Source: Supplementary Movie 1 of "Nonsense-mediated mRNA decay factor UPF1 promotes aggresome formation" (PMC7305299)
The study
The authors ask whether UPF1, known for its role in nonsense-mediated mRNA decay, also takes part in how cultured mammalian cells handle misfolded proteins. One protein they follow is CTIF, a translation factor that is also part of a complex that binds misfolded polypeptides.

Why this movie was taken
It is the live-imaging video for Fig. 6a, showing CTIF and microtubules together. Mouse embryonic fibroblasts were transiently transfected with GFP-CTIF (green) and treated with SiR-tubulin, a live-cell microtubule dye (red); overlap looks yellow. No knockdown is mentioned for this figure; whether the proteasome inhibitor MG132 was present is not stated. Single merged panel, line-scan confocal microscopy. Scale bar 5 µm (from the Fig. 6a legend). Images were recorded every 100 ms; the printed clock runs from 00:00 to 29:36 without units, which at that rate most likely means about 29.6 s.

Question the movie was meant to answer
How do the GFP-CTIF signals behave over time, and how do they relate to the microtubules?

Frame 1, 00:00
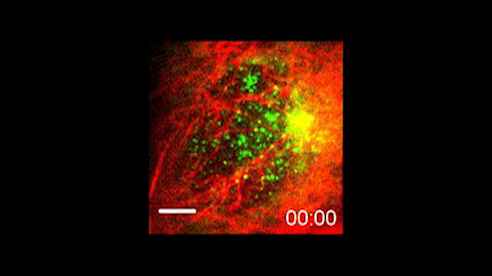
This fibroblast appears to be gathering CTIF at one main depot while many smaller CTIF bodies remain scattered. CTIF normally supports translation by binding the cap-binding complex on new mRNAs. In earlier work it also bridged eEF1A1, which recognises misfolded polypeptides, to dynactin, and CTIF collected in aggresomes (PMC5467238). Dynactin partners dynein, which walks toward microtubule minus ends, so small aggregates can be hauled to the centrosome region and packed into an aggresome, where autophagy may later clear them. The movie tests whether CTIF bodies really move this way, and its 100 ms sampling is fast enough to catch motor-driven runs.

At the start, GFP-CTIF fills a mass about 3–4 µm across within the tubulin-rich region, and microtubule bundles converge on it. This is probably an aggresome near the microtubule-organising centre, though no centrosome or misfolded-cargo marker confirms it, and the strong overlap there is partly saturation. Dozens of submicron CTIF bodies lie beside it, over an oval zone of sparse tubulin roughly 13 by 20 µm that is probably the nucleus just out of focus. Other cells filmed for this study show a depot against a similar dark oval. Many bodies sit in gaps between the bundles that cross this zone. A few sit on bundles, where they could be cargo, but one frame cannot separate transport from chance overlap. Overexpressed GFP-CTIF might also form some bodies by itself.

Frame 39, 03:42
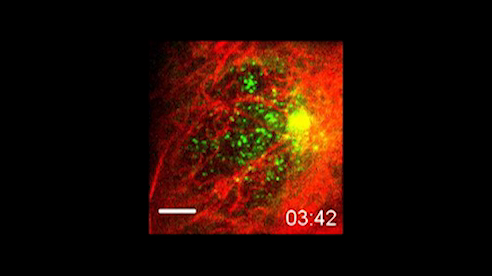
Some CTIF bodies are already being carried along microtubules, while most stay in their neighbourhoods and jostle. On the thin bundle leading to the depot, one body travels steadily for about 5 µm in 2.9 s, about 1.7 µm/s, and is lost in the glare at the depot's edge. A straight, steady run of this length, on the fibre, is what a motor produces and diffusion does not. Because the fibre runs into the depot, dynein is the likely motor, though nothing here labels it. In other cells, polyglutamine aggregates ran at about 1 µm/s (PMC6322900).

From about 2.4 s another body leaves the flank of the persistent cluster in the microtubule-poor pocket and follows the fibre beside it toward the depot side at about 1.6 µm/s. Others climb a curved fibre toward the thin bundle. Traffic is not all inward: a body on an outer bundle moves nearly 3 µm away from the depot in about 1 s, probably pulled by a kinesin.

Off the bundles, bodies behave differently. The persistent cluster keeps its place as distinct granules, and those in the central pocket press together and reappear as a short row, which favours reversible contact over coalescence. The microtubule framework and depot stay anchored.

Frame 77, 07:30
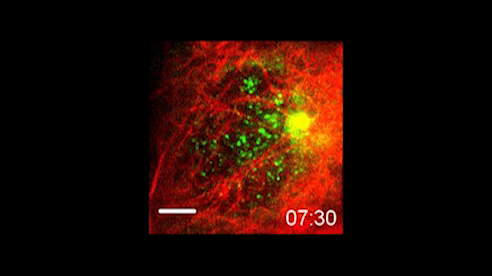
CTIF transport toward the depot side is now plain on several microtubules. A second body leaves the edge of the persistent cluster and runs about 3.4 µm along the same fibre at about 1.6 µm/s. It joins a group on the upper bundle, roughly 4–5 µm from the depot's centre. That group tightens as cargo arrives, so its gathering is at least partly transport and not only local collision. On the upper bundle itself, one body covers nearly 3 µm in about 1 s to reach the depot's rim, and another starts at about 4.8 s and advances steadily at about 2 µm/s.

On the thin bundle, a CTIF body waits at a bend for about 1 s, lies stretched along the fibre, then moves on toward the depot at about 1.5 µm/s while dimming. Pausing and stretching before a run fits opposing motors pulling on one cargo; reconstituted vesicles carrying dynein and kinesin do the same (PMC10662051). Two bodies side by side on the fibre would look similar.

In the central pocket, adjacent granules draw into a larger patch and then look elongated again, which still favours reversible contact. The persistent cluster and depot keep their places, so directed cargo is a minority among many restrained bodies.

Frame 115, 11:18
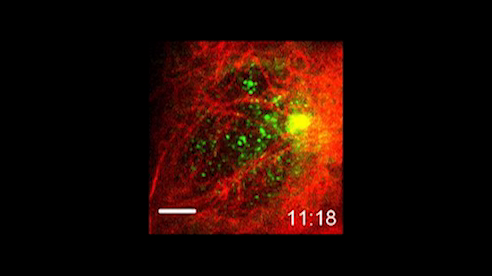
CTIF bodies go on arriving at the depot side by microtubule while those in the pockets stay restrained. A third body, moving along the fibre beside the persistent cluster at nearly 3 µm/s, reaches the group on the upper bundle about 1.4 s into this interval. The body already moving on the upper bundle completes a run of about 9 µm at about 2 µm/s and reaches the depot's flank. Slower bodies follow it at about 1 µm/s. The repeated direction and shared tracks make chance drift very unlikely. Arrival at the rim is as far as the movie can show, because the depot's glare hides what happens inside.

The upper-bundle group stretches and regroups. It looks dimmer, but allowing for the steady bleaching of CTIF it has gained signal, so bodies are probably accumulating there faster than they leave.

A solitary granule at the edge of the central pocket holds its position to about 0.1 µm for nearly 4 s. A freely diffusing submicron body would probably wander farther, so crowding or a tether likely holds it. The bright granules beside it open into a small arc without fusing, and the persistent cluster keeps its place and granular makeup.

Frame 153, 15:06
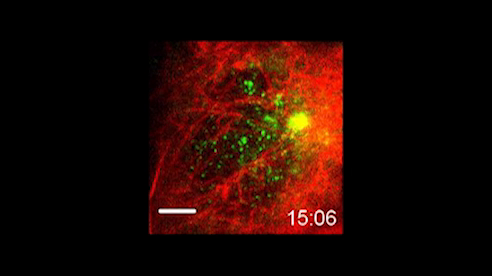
The lower bundle now shows CTIF traffic leaving the depot side. Two bodies in succession run outward along it, covering about 5.7 and 4.5 µm at close to 2.8 µm/s, while another close to the depot approaches it at similar speed. Movement both ways on one bundle suggests that both motor types are at work, dynein toward minus ends and a kinesin toward plus ends, or that the bundle contains microtubules of mixed polarity. The depot neighbourhood is therefore not a one-way sink, although the movie cannot tell whether the outgoing bodies came out of the depot or only passed its edge.

Beside the lower bundle near the depot, one CTIF body becomes clearer and lingers within a few tenths of a micrometre for about a second, as a docked or paused cargo could. The group on the upper bundle becomes compact again and persists.

Away from the tracks, CTIF granules still exchange neighbours. In the central pocket the bright arc breaks up and draws into one patch with separate granules below, which suggests weak or crowding-driven contact, although granules could overlap in depth. The solitary edge granule stays within about 0.4 µm. The depot's saturated area shrinks only as fast as bleaching would shrink it.

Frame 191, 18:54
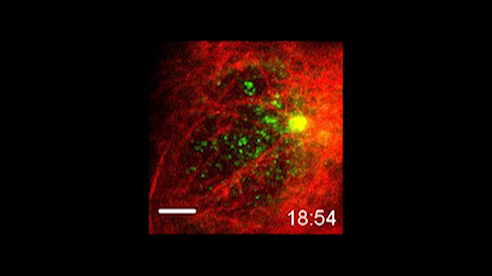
CTIF cargo again heads mostly toward the depot, but fewer runs stand out as the signal bleaches. On the lower bundle one body moves nearly 3 µm inward in about 1 s. A dim body on the upper bundle advances about 4 µm at roughly 1.9 µm/s to the depot's rim. On the thin bundle, bodies make only short inward steps of 1–2 µm, as cargo that often detaches or pauses would. A further body on a lower branch begins a slower approach, at a little over 1 µm/s.

Off the tracks, CTIF bodies keep regrouping locally. Below the lower bundle, a tight row of bodies breaks up and leaves separate, dimmer granules, so the row was a loose encounter rather than a fused aggregate. Across the bundle, several bodies gather against its central-pocket side. The bundle may act as a barrier or a weak docking surface for these, because they lie beside it rather than clearly on it.

CTIF signal now extends from the granular patch next to the depot to the depot's edge. That patch could be a local feeder, although no body is seen merging. The solitary edge granule remains in place, strengthening the case for a tether or crowding.

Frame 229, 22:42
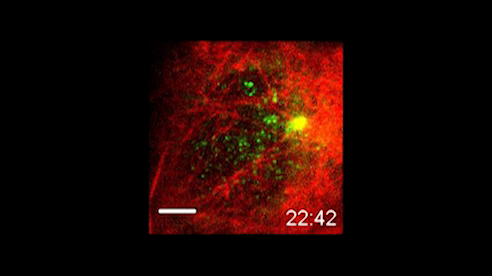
CTIF bodies that approach the depot do not all enter it. The body on the lower branch continues inward, stops for almost a second about 4 µm from the depot's centre, then moves off at about 2.5 µm/s past the depot and across its tubulin-dense far side. Passing traffic of this kind means that movement toward the depot cannot be counted as delivery unless the end of the run is seen.

The group on the upper bundle, which has gained CTIF relative to the bleaching cell, starts to break up. From about 21.6 s one body leaves it and follows an arc around a small ring about 1.3 µm across, while the others narrow into a streak just over a micrometre long. The steady curved path suggests that the body follows a bent microtubule or the surface of an organelle rather than diffusing.

The granular patch next to the depot opens from a blurred streak into several distinct granules without leaving its spot, showing that its members had not fused. The central patch loosens, and the persistent cluster and solitary edge granule remain restrained. CTIF dims broadly and smoothly, as bleaching would produce.

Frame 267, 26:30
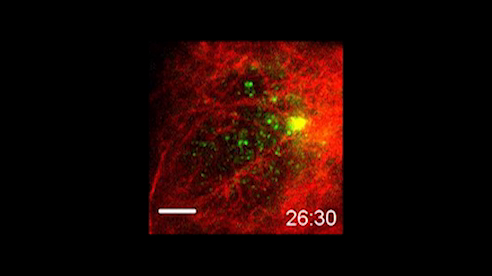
CTIF bodies now circle on the upper bundle side, which shows directed motion that delivers nothing to the depot. The body that had set out around the small ring reaches its far side, and from about 23.6 s a second follows the same path in the same sense, each taking about 1.5 s for half a turn, or about 1.4 µm/s. Random jostling would not repeat one direction, so these bodies are probably driven around a bent microtubule or an organelle. By the end of the interval the streak has broken up and one main punctum remains there.

At the outer end of the sparse zone, a CTIF body runs about 4 µm at about 2.3 µm/s, pauses for just over a second, then moves on along a curved path. Run, pause and run again is typical of motor cargo.

Beside the lower bundle, a small CTIF cluster becomes distinct about 1.3 s into this interval and stays within roughly 0.4 µm for about 2.5 s, probably docked or confined. The patch next to the depot loosens into two clear granules about 1 µm apart, and the crowded patch in the central pocket resolves into a bright pair; both fit weak, reversible contact. The persistent cluster stays restrained.

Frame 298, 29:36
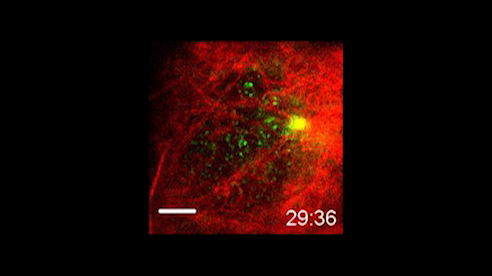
CTIF traffic still runs both ways at the end, beside a stable depot. A body that starts at the depot's edge moves outward along the lower bundle for about 8 µm in 3 s, close to 2.8 µm/s, the longest outward run of the movie. This is plus-end motor speed and distance if the minus ends lie at the depot, so kinesin is the probable driver, but the bright rim hides whether the body left the depot or merely passed it. As it passes the site of the cluster docked beside the bundle, another body sets off from there toward the depot at about 1.2 µm/s, and the cluster dims. Release of a docked member into a run is possible, though defocus could also dim it.

On the outer side, the paused body completes its curved path, and a dim one moves away from the depot along an outer bundle. Granules in the central pocket rearrange without clear fusion, and the persistent cluster barely shifts.

Over about 30 s, then, CTIF shows two behaviours: most bodies are confined or jostle, while a minority run for several micrometres along microtubules, more often toward the depot than away. Aggresomes usually build over minutes to hours, so such runs could feed the depot without visibly enlarging it here.

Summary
CTIF, a translation factor that also joins a complex binding misfolded polypeptides, occupies two kinds of structure in this fibroblast: one large depot where microtubules converge, probably an aggresome, and dozens of submicron bodies over a sparse-tubulin oval that is probably the nucleus out of focus. From other work, CTIF links cargo to dynein through dynactin (PMC5467238). Most bodies jostle in place, but a minority run along microtubules. By 03:42 one has run about 5 µm to the depot's edge. Until about 09:00 several leave a persistent cluster and join a group on the upper bundle, and another covers about 9 µm to the depot's flank. From 12:36 to 15:06 bodies also run outward on the lower bundle. Near 21:30 one passes the depot without merging, and from then to about 25:42 bodies circle a small ring. A last long outward run fills the final 3 s. CTIF signal bleaches by more than half. The depot's saturated area shrinks, but its width is steady once bleaching is allowed for. The clock counts seconds and sixtieths, since it steps by 06 per 100 ms frame, so the movie lasts about 30 s.

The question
Largely answered for this cell. CTIF exists as one anchored depot and many mobile bodies. About four-fifths of the bodies that could be followed for about 3 s or longer shift less than 1 µm; these include solitary granules and a cluster in a microtubule-poor gap. The rest include clear directed runs: about 30 straight movements longer than 2 µm, where random motion would give about one. Typical speed is 1.4 µm/s, with a range of roughly 0.7 to 2.7, and the clearest lie on visible bundles. Most (23) go toward the depot and a few (5) away. Several inward runs reach the depot's rim (by 03:42, about 05:06 and about 09:18), but glare hides any merging. Polyglutamine aggregates in other cells behaved similarly: fewer than 3% were transported at a time, at about 1 µm/s (PMC6322900). The motors are not identified here; dynein is likely for inward runs and a kinesin for outward ones. Microtubule depolymerisation and dynein inhibition would test this.

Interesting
First, the group on the upper bundle seems to be a staging post: three bodies in turn run to it along one fibre from the edge of the persistent cluster (02:24 to 09:00), and it gains CTIF relative to the bleaching cell. I am confident of the runs, less so of the function. Photoactivating the cluster would show whether its CTIF later reaches the depot.

Second, bodies circle a ring about 1.3 µm across on that same bundle side, one after another in the same sense (21:30 to 25:42). A bent microtubule or an organelle surface could guide them. The circling is clear; the cause is a guess. Super-resolution tubulin imaging with ER, lysosome and mitochondrial markers would help.

Third, CTIF bodies crowd and then reappear as separate granules, most clearly in the central pocket (03:42 to 15:06) and next to the depot (22:42). They may be gel-like, solid or membrane-bound rather than freely fusing droplets. I am moderately confident that fusion is rare, but not of the cause. FRAP and electron microscopy of the same bodies would test this.

